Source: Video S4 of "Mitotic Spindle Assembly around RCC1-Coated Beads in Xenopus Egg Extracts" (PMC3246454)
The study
The authors couple purified proteins to porous glass beads about 10 µm in diameter, as substitutes for chromosomes, put them in metaphase-arrested Xenopus laevis egg extract (cytoplasm, no intact cells), and test what individual proteins contribute to mitotic spindle formation. RCC1 is the exchange factor that produces RanGTP near chromosomes.

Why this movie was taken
It compares two bead types side by side. Left: a bead coated with RCC1. Right: a bead coated 1:1 with RCC1 and the human kinesin-1 motor domain carrying R203K, a mutation chosen to reduce ATPase activity and motility while preserving microtubule binding. Red is rhodamine-labelled tubulin (microtubules); green is the bead (Alexa Fluor 488 streptavidin). Extra wild-type Ran (8–10 µM) was added. Live wide-field fluorescence time-lapse; both panels cover the same 49 min, with the clock printed at top left (100 frames, so about 0.5 min apart by calculation). No scale bar is visible; the bead diameter gives the approximate scale.

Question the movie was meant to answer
Does adding the mutant kinesin to an RCC1 bead change the bead's behaviour or the microtubules around it over time?

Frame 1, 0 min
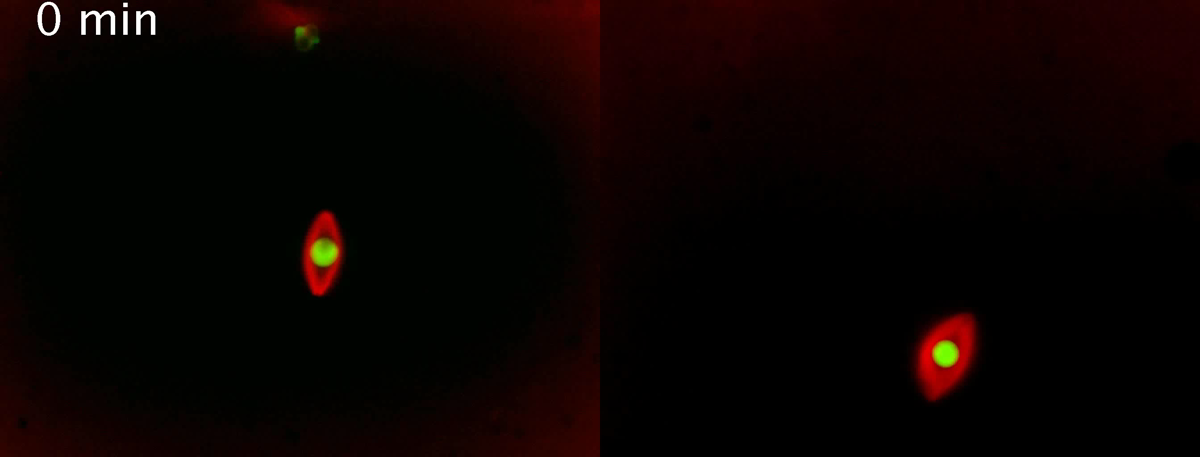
Each bead stands in for a chromosome. RCC1 on its surface loads GTP onto Ran, and the extra Ran supplies more substrate. In egg extract, RanGTP is known to free assembly factors such as TPX2 from importins, so microtubules nucleate nearby without centrosomes. Motors such as Eg5 and dynein then sort and focus them into two poles, minus ends outward. On real chromosomes, plus-end-directed chromokinesins also link the arms to microtubules. The R203K kinesin tests one part of that link: it should grip microtubules but walk poorly, so it asks whether attachment, with little motility, alters bead position or the array.

Both beads have already built spindles before the clock starts, so assembly itself is not on view. Each bead sits near mid-spindle between two tapered ends, in an array a little over three bead diameters long: about 32 µm for the RCC1 bead and about 36 µm for the RCC1–kinesin bead. Around the RCC1 bead, microtubules run mostly along the flanks, leaving tubulin-poor pockets poleward of the bead, as if bundles pass around it. The RCC1–kinesin spindle is also broader, about 20 µm against 15 µm, and more evenly filled, which might reflect microtubule capture but could be ordinary spindle-to-spindle variation or focus. Starting from two nearly centred beads, the test is whether each keeps that position.

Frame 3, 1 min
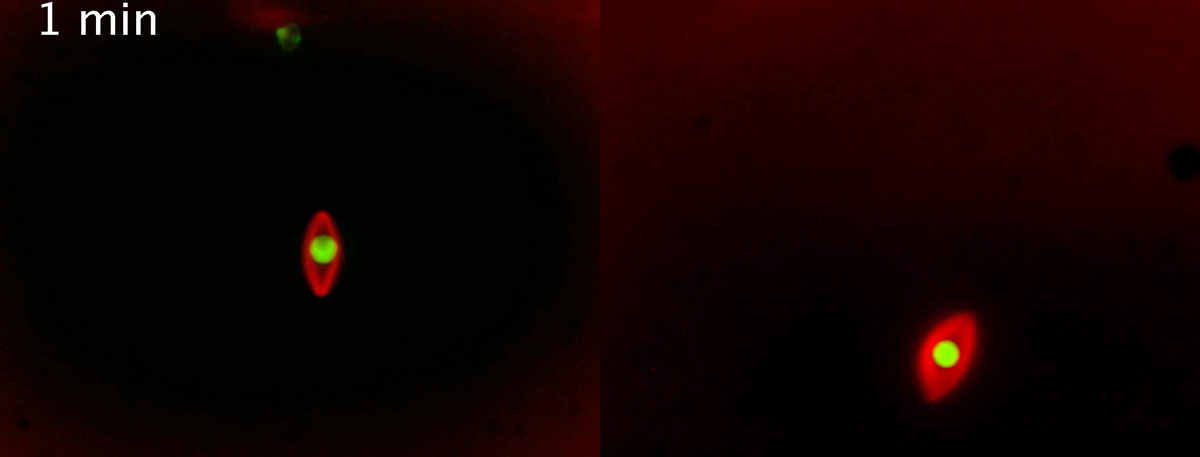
The RCC1 bead starts to move toward one pole during this first minute. It slides a little over 1 µm in the same direction in each successive frame while the poles move only a few tenths of a micrometre and the spindle straightens slightly. Its tubulin-poor pockets persist, consistent with bundles that pass around the bead and grip it weakly enough to let it slide.

Both spindles otherwise hold their length and two-pole shape. In metaphase-arrested extract such constancy is known to be dynamic: average microtubule lifetimes are only about 16–20 s (PMC5814149), with sliding poleward while new ones nucleate, so a stable outline probably reflects balanced gain and loss rather than static polymer.

The RCC1–kinesin bead stays centred. Its array looks brighter at 1 min, but the surrounding extract brightens too, so this is not evidence of added microtubules. A minute is too short to separate firm attachment from a bead that simply has not yet drifted.

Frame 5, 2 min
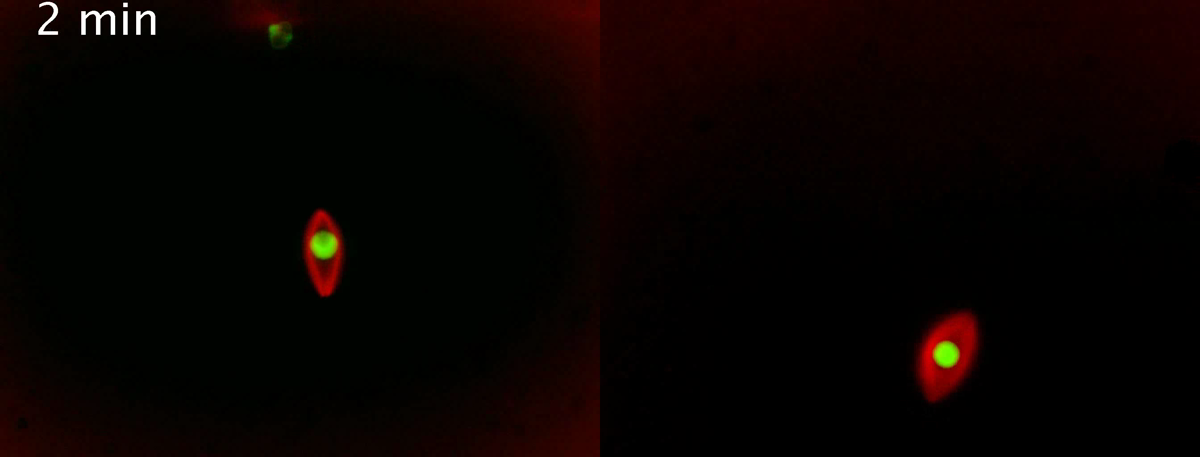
The RCC1 bead keeps moving toward the same pole. It advances in the same direction in each successive frame, about 1.5 µm over the minute, reaching nearly 3 µm off mid-spindle, while the spindle's ends stay nearly fixed, so the bead is moving within the array rather than being carried along with it. The tubulin-poor pocket ahead of it shrinks and the one behind lengthens.

Poleward flux in extract spindles is known to run at about 2 µm/min, so sliding microtubules could be dragging the bead, or dynein recruited to its surface could be pulling it toward minus ends. Growing microtubules behind the bead could also push it: in this study's movie of a monopolar RCC1 array, the bead travels away from its single pole with its microtubules trailing. This movie cannot yet separate the three.

The RCC1–kinesin bead stays centred. Its mutant motors may grip microtubules from both half-spindles and balance the poleward pulls, though one bead over two minutes is weak evidence. Its array dims along with the surrounding extract, which does not indicate polymer loss.

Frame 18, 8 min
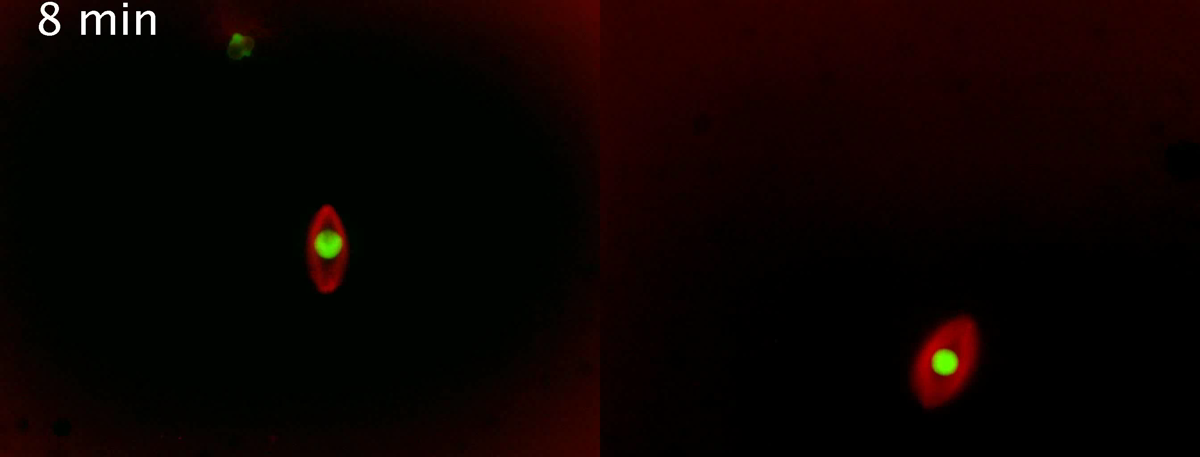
The RCC1 bead oscillates along its spindle rather than moving steadily to a pole. Its first excursion peaks near 3 µm off-centre at about 2.5 min, it drifts back to within 1 µm of mid-spindle by 4–5 min, moves out to about 4 µm toward the same pole by 7 min, then turns back to about 1.5 µm by 8 min. The spindle stays about 34 µm long, and the pockets ahead of and behind the bead swap length as it moves.

Steady flux drag alone does not explain these reversals; the bead's grip must shift between opposing forces. One guess is dynein on the bead engaging one half-spindle's microtubules, releasing, then being outcompeted by the other side; growing microtubules or converging flank bundles might also push it back.

The RCC1–kinesin bead stays within 1 µm of mid-spindle even as its whole spindle drifts nearly 3 µm. That fits poorly motile kinesin heads acting as a brake on bead sliding, though a denser array could also confine it.

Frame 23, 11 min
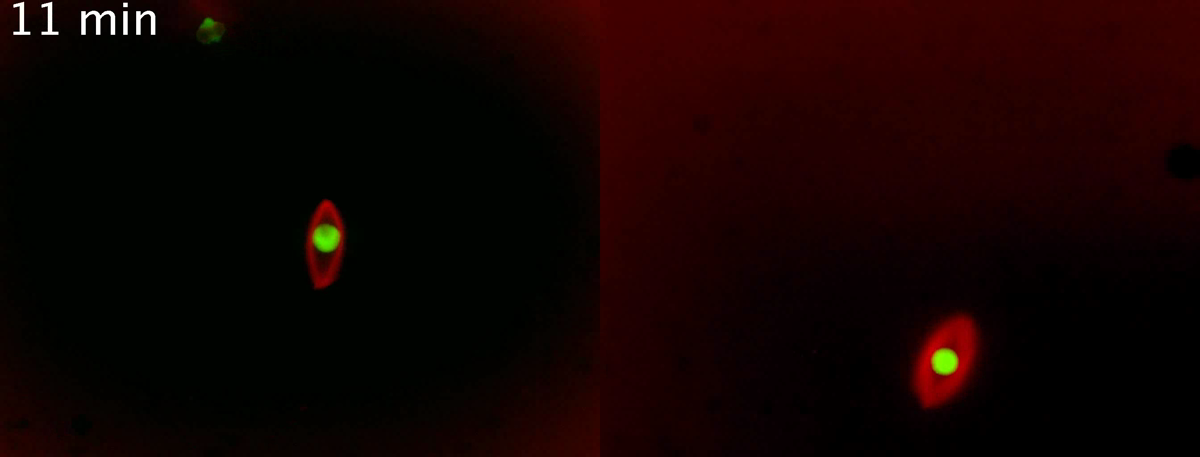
The RCC1 bead makes another excursion toward the same pole as before. It starts about 1.5 µm off mid-spindle, reaches roughly 3–3.5 µm by 10 min, then slips back a little by 11 min. The spindle keeps its length of about 34 µm and the poleward pocket behind the bead lengthens during the outward move, so the bead is again moving within the array. This repeated stall short of the pole fits a pull toward minus ends, perhaps by surface-recruited dynein, opposed by resistance where the flank bundles converge.

Because the excursions seen so far favour one half-spindle, my 8 min idea of a tug-of-war between the two sides is weakened. A biased pull plus push-back would be enough, with the bias perhaps set by an uneven motor coat or uneven half-spindles.

The RCC1–kinesin bead stays at mid-spindle throughout, despite a thin tubulin-poor gap beside it. That continues to favour attachment by the mutant heads, although confinement by the fuller array is not excluded.

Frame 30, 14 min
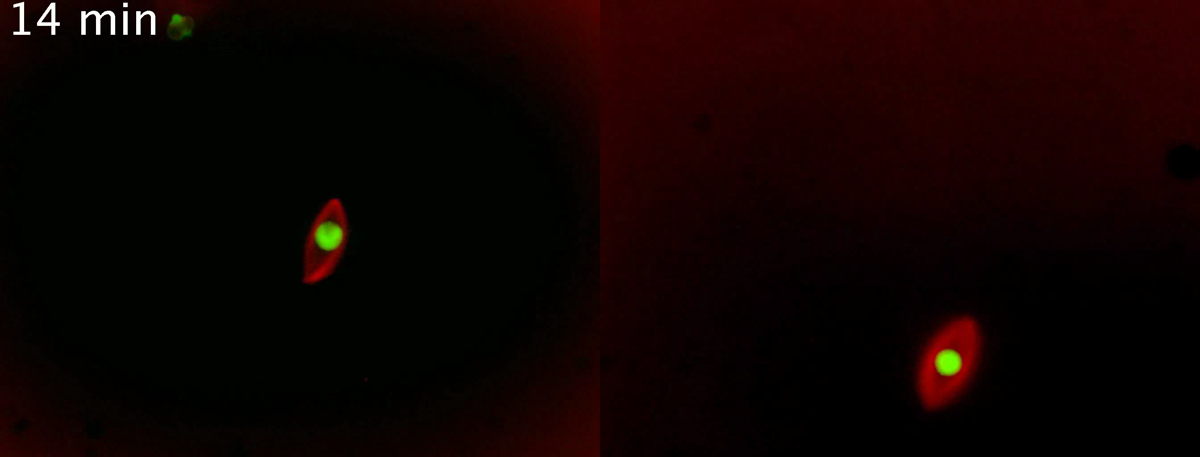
The RCC1 bead completes another swing. It slips from about 2.5 µm off-centre back to under 1 µm by 12–13 min, then heads toward the same pole again, reaching roughly 2.5 µm off-centre by 14 min. Earlier peaks fell near 2.5, 7 and 10 min, so the excursions recur but not evenly. This suggests a force that builds and then fails, perhaps as dynein on the bead engages microtubules and detaches under load. The bead has yet to move clearly past centre toward the other pole, which supports a biased force.

The RCC1 spindle also tilts by about 15°, and its far pole skews sideways while the length stays near 34 µm. Local extract flow or uneven flank bundles could cause this. The tilt may follow from weak bundle–bead coupling, but that is a guess.

The RCC1–kinesin bead remains at mid-spindle and moves with its array through a small drift of 1–1.5 µm, as expected if the mutant heads hold it to the surrounding microtubules.

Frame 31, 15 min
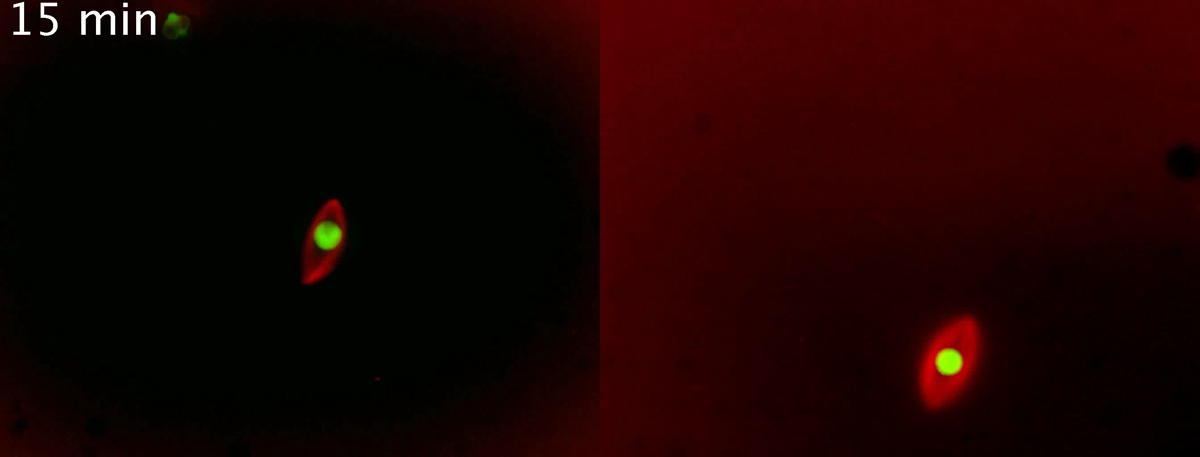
The RCC1 bead nears the outer end of its current excursion. Over this half-minute its offset grows slightly, from about 2.5 to nearly 3 µm toward the pole it has favoured, mostly because the spindle shifts by a few tenths of a micrometre around it. The spindle stays about 34 µm long and keeps its tilt and skewed far pole. Earlier excursions turned back at 3–4 µm, so the bead is close to that range, where outward force and resistance from the converging bundles probably come near balance. The long tubulin-poor pocket behind the bead persists, consistent with few microtubules ending on its surface there.

The RCC1–kinesin bead remains at mid-spindle, with tubulin signal close around it, as expected if the mutant heads hold nearby microtubules. Its array looks brighter, but the whole surrounding extract brightens too, so this does not show new polymer.

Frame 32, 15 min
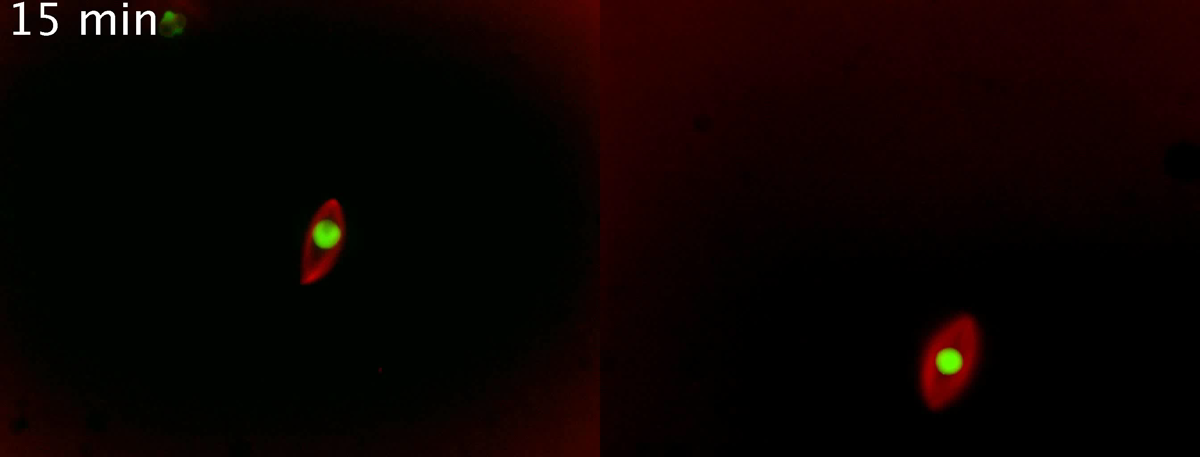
The RCC1 bead has almost stopped at the outer end of its excursion. It sits just over 3 µm off mid-spindle, toward the pole it has favoured, having crept only a few tenths of a micrometre further along its spindle in this half-minute. Outward force and resistance probably balance here, about where earlier excursions also turned back. A bead that is briefly unattached and simply resting between the flank bundles would look the same. The spindle's length and tilt do not visibly change.

The RCC1–kinesin bead also stays put, at mid-spindle. While both beads are nearly still, this interval cannot separate firm attachment by the mutant heads from confinement; the evidence for a difference remains the RCC1 bead's earlier swings.

The tubulin signal around the RCC1–kinesin spindle falls, but it falls across the surrounding extract too while the array keeps its outline. This reverses the brightening noted just before and fits a shift in the image's baseline rather than microtubule loss.

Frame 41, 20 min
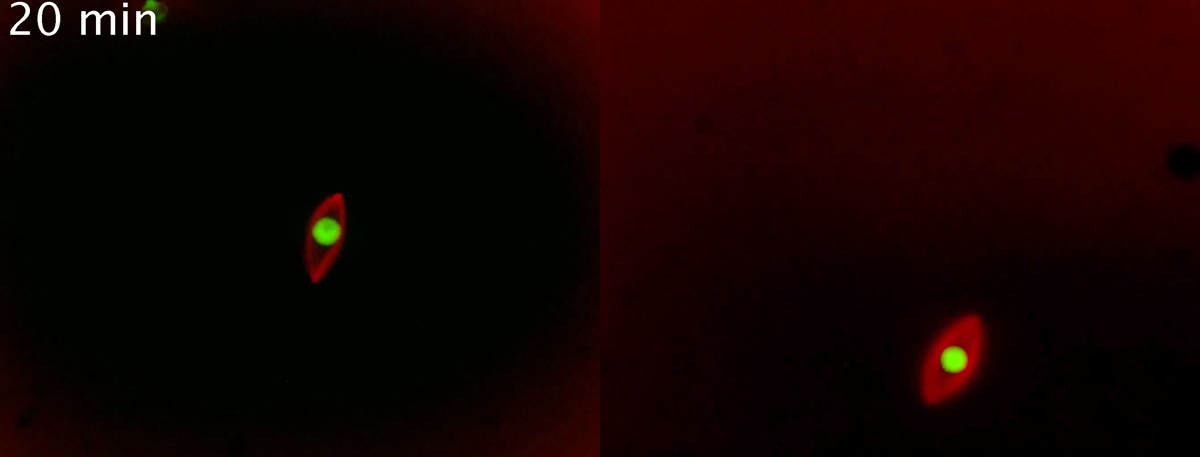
The RCC1 bead's large swings have given way to a steadier off-centre position. It eases from just over 3 µm to about 2 µm off mid-spindle by 16 min and then stays 2–3 µm out until 20 min, on the same side as before, without returning to centre. Outward force and bundle resistance may be nearly balanced, or the bead may simply rest loosely between the flanks. The skewed far pole straightens, leaving two bundles converging around a tubulin-poor pocket; motors that slide and cross-link microtubules probably realigned them, though relaxing extract flow could also do it.

The RCC1–kinesin spindle rotates by roughly 7° at nearly constant length, and its bead stays at mid-spindle. That is expected if the mutant heads couple bead to array, but a confined bead would do the same. Its brighter array again rises with the surrounding extract, so it does not show added polymer.

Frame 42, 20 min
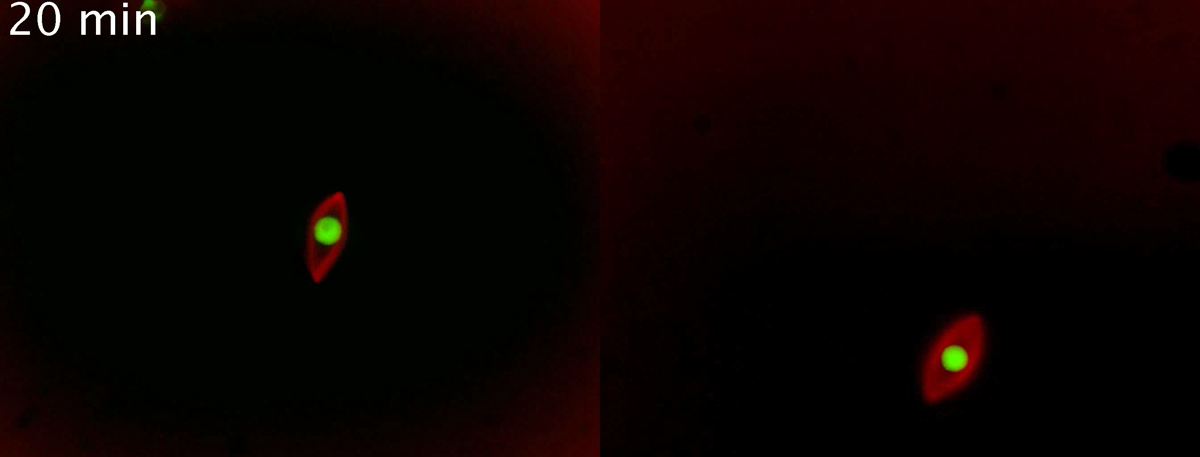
Neither spindle visibly changes over this half-minute. The RCC1 bead remains a little over 2 µm off mid-spindle, on its usual side, and bead and array shift together by about half a micrometre, so the bead does not slide within the array. This extends the quiet phase that began around 16–17 min. The tubulin-poor pocket behind the bead keeps its length between the flank bundles, which suggests that few microtubules fill the space that would link bead to pole. A weak, balanced pull and a loosely resting bead remain equally possible.

The RCC1–kinesin bead also holds at mid-spindle, with tubulin signal still close around it. With both beads still, this interval adds nothing to the case for gripping by the mutant heads over confinement. Tubulin signal in the surrounding extract dims again by about as much as the array does, while the spindle's outline persists, so this fits a baseline shift in the image rather than depolymerization.

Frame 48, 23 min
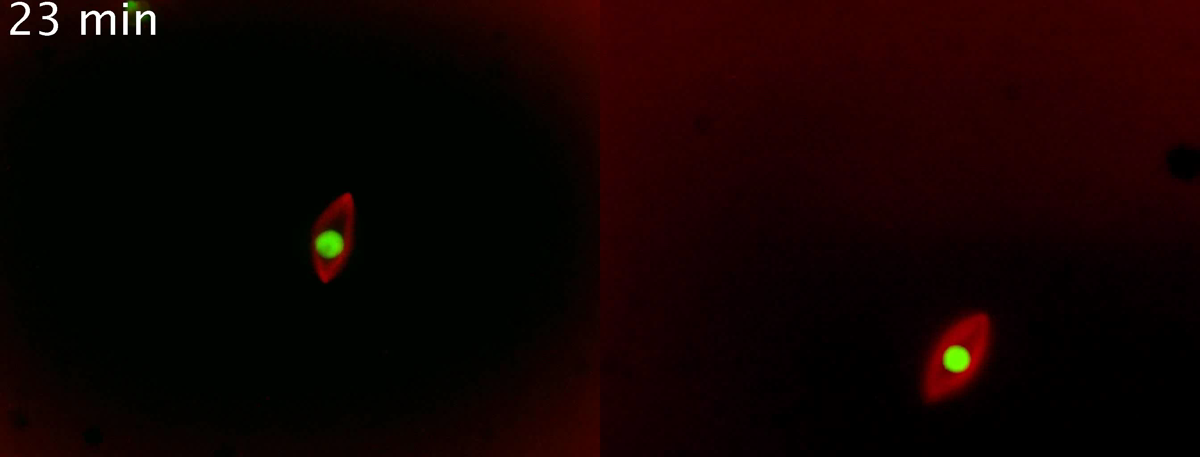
The RCC1 bead now crosses mid-spindle and moves toward the pole it had not visited clearly before. It goes from about 2.5 µm on its usual side to nearly 3 µm on the other, covering most of the distance at roughly 3 µm/min between 21 and 22 min and then slowing. The poles barely move, the tubulin-poor pockets swap length, and the bead ends up against one flank bundle.

The one-sided pull I favoured at 11 and 14 min is therefore too simple; an alternating tug-of-war fits better. Flux would carry a bead outward from mid-spindle, so it cannot by itself explain the inward half of this path. Dynein on the bead may have lost one half-spindle's microtubules and caught oppositely oriented ones, perhaps in that flank bundle, though motors are not visible here.

The RCC1–kinesin bead stays at mid-spindle and drifts about 1 µm with its array. This renewed contrast again fits gripping by the mutant heads, with confinement still possible.

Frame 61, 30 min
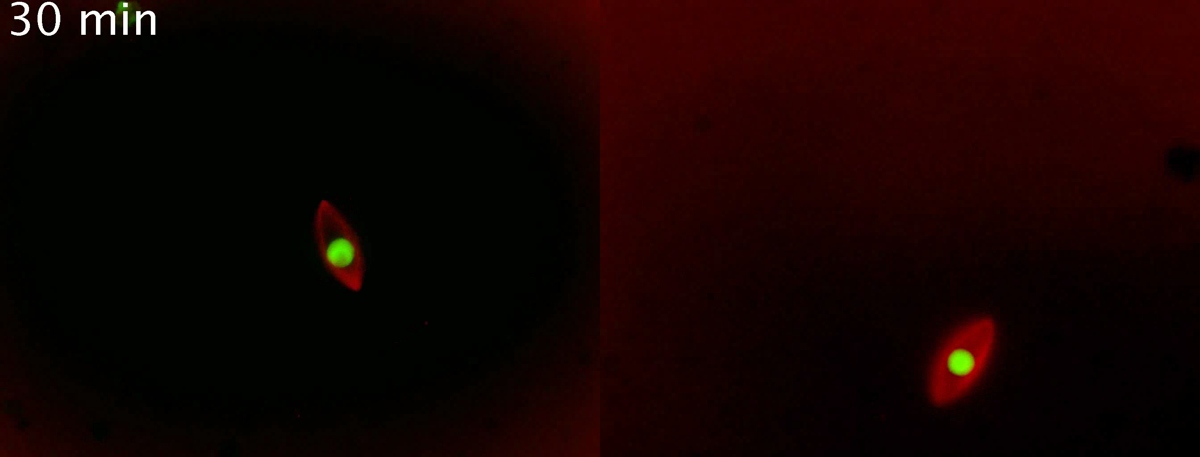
The RCC1 bead now oscillates on the other side of its spindle. It eases from about 3 µm to within about half a micrometre of mid-spindle by 25–26 min without clearly crossing back, then moves about 4 µm by 28 min toward the pole it first approached at 23 min. It peaks a little over 4 µm off-centre and has already slipped back to about 2.5 µm by 30 min, while the tubulin-poor pocket behind it lengthens and shortens. The outward speed, up to about 2.5 µm/min, suits flux, dynein or pushing by growing microtubules, but flux cannot explain the returns. A bias that switches sides weakens my 11 min guess of fixed unevenness, so microtubule contacts probably shift between half-spindles.

The RCC1 spindle also swings by 35–40°, mostly before 28 min, at nearly constant length. The bead moves both inward and outward during this turn, so rotation alone does not set its direction; extract flow may drive it, although a bead cluster near the field's edge barely drifts during these minutes, which argues against strong bulk flow there.

The RCC1–kinesin bead stays within about 1 µm of mid-spindle through a drift of about 2 µm, again favouring a grip by the mutant heads, though confinement remains possible.

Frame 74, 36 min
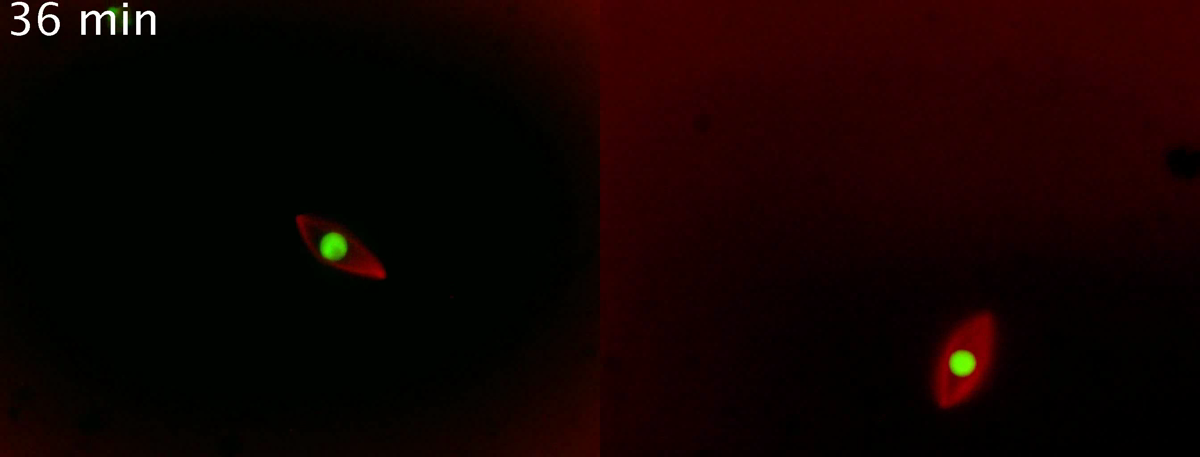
The RCC1 bead now crosses its spindle quickly. It returns almost to mid-spindle by 31 min, moves back out to about 4 µm off-centre by 34 min, then reverses and covers over 6 µm in 1.5–2 min, ending 2.5–3 µm toward the opposite pole. This second clear crossing strengthens the alternating balance between half-spindles. At 4 µm/min or more, partly inward, it exceeds what typical flux drag would give, so an active force must switch sides: dynein changing its engagement is one guess, pushing by microtubules growing behind the bead another, perhaps helped by bundles squeezing it back.

The RCC1 spindle also turns by about 35° and lengthens by roughly 10%, from about 36 to 40 µm. Sliding or reduced tilt out of the focal plane could explain the lengthening.

The RCC1–kinesin bead stays within about 1–2 µm of mid-spindle as its array rotates slightly. The mutant heads need not clamp it rigidly, but they could damp such swings; confinement by the fuller array remains possible.

